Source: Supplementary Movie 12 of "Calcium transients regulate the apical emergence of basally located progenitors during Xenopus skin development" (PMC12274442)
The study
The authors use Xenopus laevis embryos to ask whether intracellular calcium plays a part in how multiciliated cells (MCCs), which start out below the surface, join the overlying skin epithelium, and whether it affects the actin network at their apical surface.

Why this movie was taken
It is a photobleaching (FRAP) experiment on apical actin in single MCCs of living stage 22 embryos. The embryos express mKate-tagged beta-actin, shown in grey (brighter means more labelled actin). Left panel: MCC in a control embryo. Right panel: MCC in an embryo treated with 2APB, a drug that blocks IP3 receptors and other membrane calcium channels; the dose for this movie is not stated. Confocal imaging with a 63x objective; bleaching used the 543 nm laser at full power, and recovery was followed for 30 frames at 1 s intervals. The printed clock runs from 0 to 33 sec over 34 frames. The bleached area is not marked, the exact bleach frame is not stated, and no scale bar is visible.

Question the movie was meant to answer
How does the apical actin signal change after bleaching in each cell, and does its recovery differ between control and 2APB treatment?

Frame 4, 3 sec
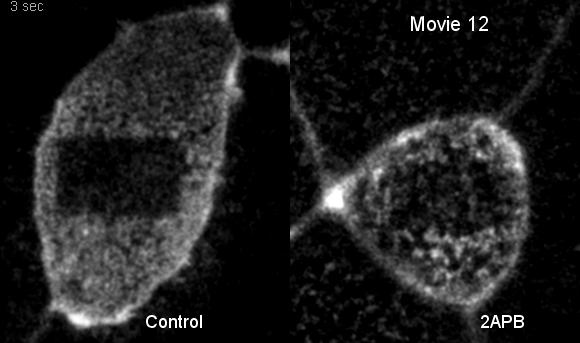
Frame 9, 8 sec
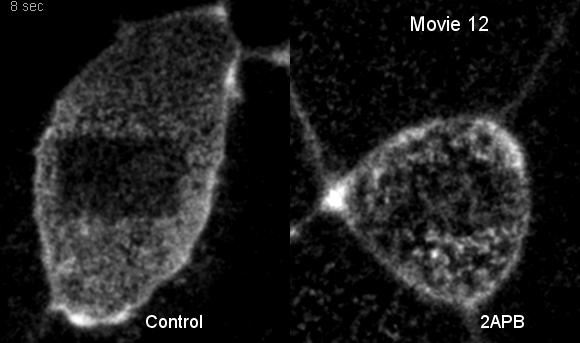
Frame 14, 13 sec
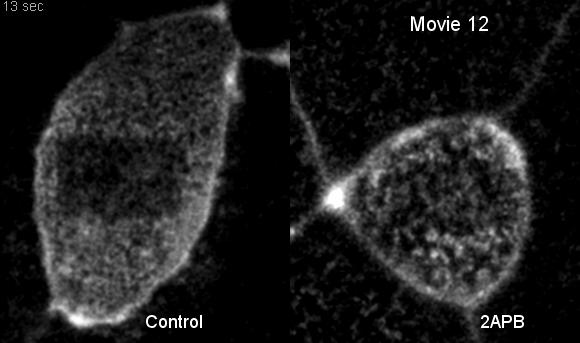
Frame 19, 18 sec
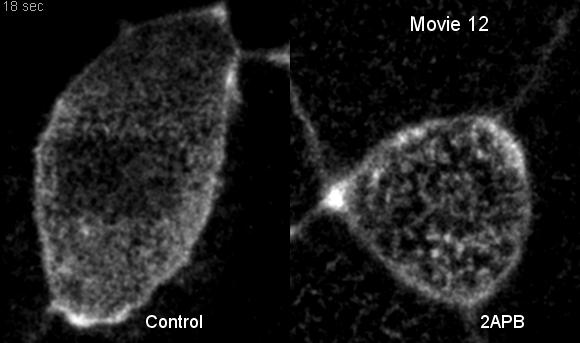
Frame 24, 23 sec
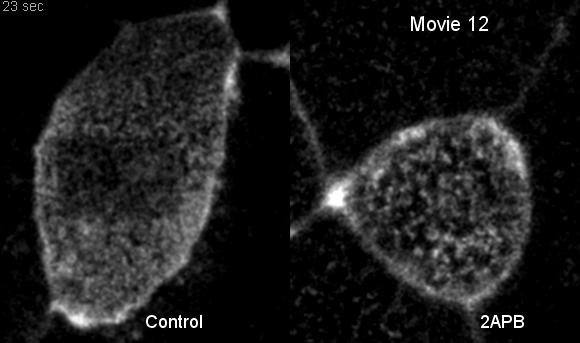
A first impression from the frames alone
Apical actin returns further in the 2APB cell than in the control, with a fast early phase, a slow later phase and no clear plateau. Seen: both zones start near a fifth of baseline and rise quickly for a few seconds, then slowly. The control rectangle is still traceable late, while the 2APB zone has largely merged with its surroundings; earlier notes put the end values near 40% and 51% raw. Established: actin FRAP mixes monomer diffusion with filament turnover. Inference: blocking calcium channels may leave filaments less stabilised, so a sparse network could go with faster exchange as well as with reduced assembly. A smaller or earlier-stage cell, or a different bleached fraction, could do the same. One cell per condition.

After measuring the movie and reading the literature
Bleached actin returns further in drug-treated skin cell
After a patch of labelled surface actin is bleached, more of it returns within 30 seconds in the one frog skin cell treated with a calcium-channel blocker than in the one untreated cell shown, a result the paper itself reports and plots for 10 treated and 8 control cells.

The cause is not tested by this movie: it holds one control and one treated cell, with no second calcium block, no actin drugs and no match for cell size. What can be checked is whether more actin signal returns in the 2APB cell, and it does.

Multiciliated cells carry an actin network at their apical surface. If filaments exchange faster, bleached actin is replaced sooner. Both cells are bleached by frame 4 in clean rectangles of similar relative size (19% and 22% of the cell), to 0.185 and 0.196 of baseline. Raw signal ends at 0.41 in control and 0.51 in 2APB. Corrected for fading of about a fifth, the control regains 0.42 of what it lost and the 2APB cell 0.53. The order holds with other backgrounds and references, and a tile bootstrap puts the gap at 0.17 (0.08 to 0.28), within two cells only.

Some measurements are weaker. Small patches overlap, 0.29-0.51 in control and 0.41-0.63 in 2APB. The 2APB box margin recovers no more than the control. Late slopes do not differ clearly. The curves bend, early slopes being about twice late ones, but a separate fast phase is favoured only in control. Neither curve levels off, so no mobile fraction can be read.

Recovery does not come mainly from the box edges. This fits exchange with a cytoplasmic pool, an inference from one plane.

The link to less stable filaments is only partly supported. Treated cells are smaller with less apical actin, and apical actin is reported to become more static as these cells develop (PMC9018822), so immaturity could give the same result. The paper's separate finding that 2APB makes the network sensitive to latrunculin supports destabilisation. Against it, unbleached texture keeps its pattern about equally in both cells over 28 s, though a modest difference could be missed.

The finding is not new. The text states it, Supplementary Figure 9E shows these very cells, and 9F plots 8 control and 10 treated cells, reaching about 0.26 and 0.43 at 26 s with no plateau. By my normalisation the movie cells, the control especially, recover more than those means, so the movie's gap is smaller than the plot's; a different normalisation may explain that. The nearest other paper opened, PMC11942550, reports that the drug fragments apical actin in these cells.

Conclusion: a real difference, already published as the purpose of this movie. Low interest.

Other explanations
1. Smaller or less mature cell: about 50% as a contributor (can act together with faster exchange). For: the 2APB cell is smaller in the movie (segmented 34151 v 52287 px including attached junction, panels at about the same scale); 12.5 uM 2APB lowers apical area and apical actin; PMC9018822 states apical actin becomes more static as MCCs develop. Against: embryos were both stage 22. Untested: matching by apical area.
2. Larger unbound pool or out-of-plane signal in the 2APB cell: about 30% as a contributor. For: less apical actin in 2APB cells. Against: only 0.04 (control) and 0.03 (2APB) recovers in the first second; diffusion faster than the bleach step would be missed.
3. Acquisition fading or display scaling: about 5%. Fading is similar and offsets do not remove the gap.
4. Variation between two single cells: about 10%. Cannot be tested in the movie; the paper's SEM bands do not overlap late, but only 3 embryos per group.

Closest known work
PMC12274442 (source; passages and figures opened): same experiment, same two cells, same conclusion. What is left: fits, depth dependence, patch spread and texture persistence, which I did not find there.
PMC11942550 (nearest other paper, opened by keyword passages): in Xenopus MCCs 2-APB or U73122 fragments apical actin, and calcium bursts drive fusion and extension of actin structures. Same drug and cell; no FRAP passage was returned. It reports lower RhoA reporter signal with 2-APB, where the source reports none lost.
PMC9018822 (opened by keyword passages): apical actin dynamic early and more static later; no drug and no FRAP passage returned.
Sedzinski 2017 (RhoA and actin dynamics in MCC emergence): seen only in a reference list, not found by search, not read.

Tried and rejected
Edge inflow as main source: rejected, recovery is not greater near the box edge. Unequal bleach depth or fraction: nearly matched. Background, saturation, reference choice: do not remove the gap. Two phases in both cells: supported by the fit only in control. Clear separation of all parts of the two zones: not found, patches overlap. Return of recovered actin to the original pattern: r 0.31 (control) and 0.18 (2APB) against shifted-null maxima of 0.16 and 0.11; weak, and depends on an assumed fading factor of 0.8. Lower texture persistence in 2APB: not found.

